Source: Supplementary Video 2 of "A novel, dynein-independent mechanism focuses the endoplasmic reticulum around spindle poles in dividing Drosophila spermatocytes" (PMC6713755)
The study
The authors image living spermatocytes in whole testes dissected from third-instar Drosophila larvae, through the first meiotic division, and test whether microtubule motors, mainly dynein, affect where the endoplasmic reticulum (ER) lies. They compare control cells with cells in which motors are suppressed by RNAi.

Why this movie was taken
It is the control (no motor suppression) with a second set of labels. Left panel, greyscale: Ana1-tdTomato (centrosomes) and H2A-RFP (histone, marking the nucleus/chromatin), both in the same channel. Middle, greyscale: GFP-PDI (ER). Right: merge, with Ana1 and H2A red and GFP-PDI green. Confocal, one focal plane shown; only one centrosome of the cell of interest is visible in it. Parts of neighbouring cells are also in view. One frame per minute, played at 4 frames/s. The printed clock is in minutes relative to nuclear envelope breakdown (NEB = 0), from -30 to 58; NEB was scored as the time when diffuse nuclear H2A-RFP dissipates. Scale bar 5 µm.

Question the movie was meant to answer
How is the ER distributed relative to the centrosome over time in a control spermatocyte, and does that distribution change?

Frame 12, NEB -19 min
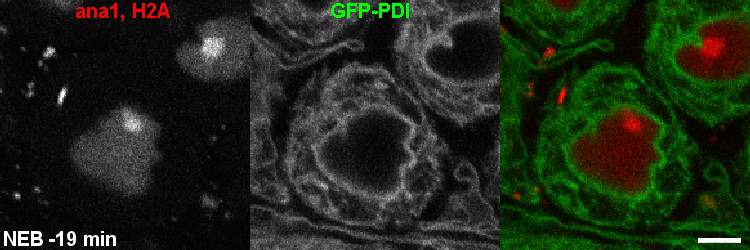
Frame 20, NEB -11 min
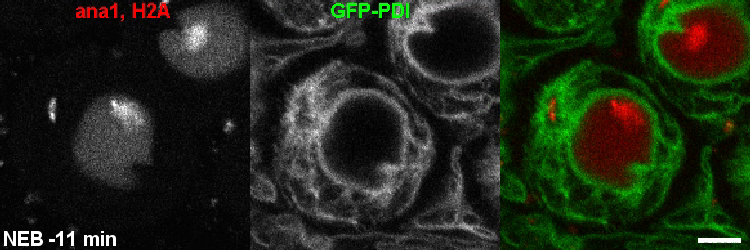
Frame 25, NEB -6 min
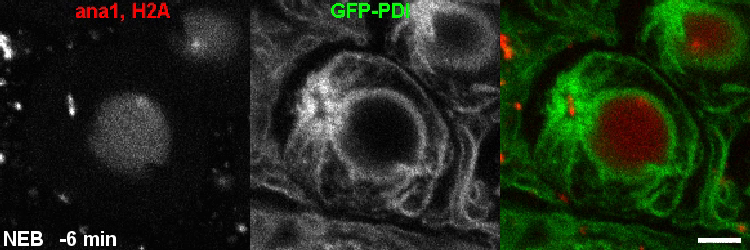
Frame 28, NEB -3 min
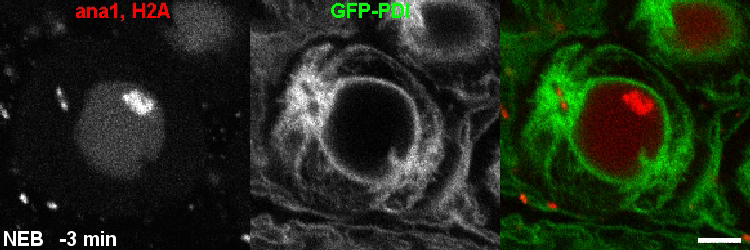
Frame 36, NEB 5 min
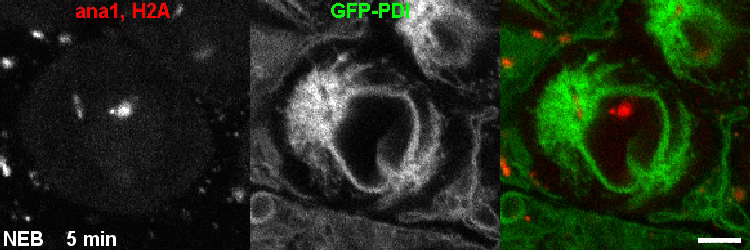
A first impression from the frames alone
ER gathers around the centrosome before the nuclear envelope loses diffuse H2A, and a neighbour does so at about the same time. Seen: ER is not enriched at the Ana1 rod at -19 min, fills the space between rod and nucleus from about -18 min, and forms a dense aster-like mass by -8 to -6 min, while diffuse H2A is still held in the nucleus. The upper neighbour also concentrates PDI on one side of its nucleus from about -11 to -8 min, and it loses diffuse H2A only slightly later. Inference: gathering follows a shared cell-cycle cue rather than envelope opening, and membranes probably lie along astral microtubules. The movie does not show which motor or linker acts.

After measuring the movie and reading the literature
Membranes gather at centrosome before nucleus opens
In a fly sperm-precursor cell, the internal membrane network gathers around the centrosome about nine minutes before the nucleus loses its contents, as the source paper already describes and plots.

As a Drosophila spermatocyte enters meiosis, its centrosomes leave the cortex and collect the endoplasmic reticulum around themselves. The first reader noticed that this precedes loss of diffuse nuclear histone, and that a neighbour does much the same.

What cannot be tested comes first. A shared cell-cycle cue would need many cells of a cyst in 3D and Cdk1 inhibition; these movies offer one plane and two comparable cells.

The order itself is real. In the central cell, PDI beside the Ana1 rod is 75 at -19 min and 156 at -8, with half-rise at -11.1; nuclear H2A is flat until -4 and half lost at -2.2. The focal plane hops, but the rise continues within frames 16-23. Saturation, repeated frames and gain drift do not explain it. One correction: a modest ER patch already sits inside the rod at -30, so 'not enriched at -19' depends on where one measures (ratio 0.79 centred, 1.30 adjacent).

The neighbour is weaker. With its envelope excluded, notched-side ER begins rising at about -21, earlier than stated, though that step coincides with a focus hop. Its H2A dims at -7 because the plane has moved; true loss comes at about +1 to +2.

ER rises at the centrosome before NEB in 4 of 4 main cells. In dynein RNAi Videos 3 and 4 ER runs to centrosomes that stay cortical, and in Video 4 it triples by -11 while H2A is flat. This argues against mere centrosome arrival in dense ER and against envelope opening as the trigger. The lead is not fixed: control Video 1 has half-rise at -4.9 and finishes after NEB.

The source paper says this. Its text describes a steady increase as centrosomes migrate, nearly complete by NEB; Fig 2c plots it; Fig 3a shows this very cell; Fig 4 shows no ER focus after colchicine; Figs 5 and 6 and Fig S3 exclude or bypass other motors. It states cyst synchrony and proposes a cyclin/Cdk trigger, though cyclin B is already high at -33. Earlier work found prophase gathering in neuroblasts and cyclin A control in embryos.

The main observation is sound. The interpretation is supported for order, and by the paper's data for microtubules, but the shared cue is untested. Nothing measurable is left as new.

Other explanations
1. Focus change alone (about 3% for the central cell; about 40% as a contributor to the neighbour's steps). For: plane hops are real. Against: rise within frames 16-23, repeats in 3 of 3 other movies, and the paper measures in the z-slice that bisects the centrosome.
2. The centrosome simply moves into ER already dense beside the nucleus (about 5% as sole cause). For: rod-nucleus distance falls from 72 px at -25 to 34 px at -16, before most of the rise. Against: adjacent PDI nearly doubles after arrival (99 at -16 to 190 at 0), and 2 of 2 RNAi cells gather ER without approach.
3. Envelope opening triggers gathering (about 2%). Against: lead of about 9 min here; in Video 4 ER has tripled by -11 with H2A flat. Caveat: H2A retention does not exclude local permeability; in Video 1 about 30% of the rise comes after NEB.
4. The interphase dynein mechanism strengthened (about 10% as a contributor in controls). For: inner ER patch at -30. Against: movement persists in Dhc64C RNAi.
5. Gain or bleaching (about 1%). Against: bystander tissue and panel mean change far less.

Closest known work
Nearest, opened: PMC6713755 (source). Same cell, same event, timing plotted relative to NEB, microtubule dependence. Left as new: only a minute-by-minute comparison with one neighbour, which is too poorly measured to count.
PMC4554919 (opened, passages): Drosophila neuroblasts gather ER at centrosomes in prophase before NEB; in spermatocytes, scored by the same H2A criterion, ER is said to begin organising on opposite sides 'at the time of NEB'. Our onset is earlier, as in the source paper.
PMC4331435 (opened, passages): Pdi-GFP/H2-RFP embryos; ER movement to poles coincides with NEB; cyclin A, not cyclin B, starts it in arrested embryos. Same cue idea, different cell type and timing.
PMC8870657 (abstract only, not opened): spermatocytes in a cyst divide in synchrony.

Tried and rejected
Sigmoid fit of neighbour ER failed; its H2A fit is contaminated by chromatin and plane change. The envelope-excluded repeat worked until +1, then stopped with an error when the nuclear mask vanished. The Video 4 tracker in a check locked onto the printed label, and the mean-disc measure in a check gave a slow rise (22 at -18, 45 at -10, 81 at 0, 162 at +12; failed fit at +9.6 ± 5.6), because its disc partly lay outside the cell; replaced by a check with positions checked on images. Rod fits in Video 3 after +4 discarded. Ratio to far cytoplasm is noisy after about -5. Cdk dependence and 3D totals cannot be tested here.

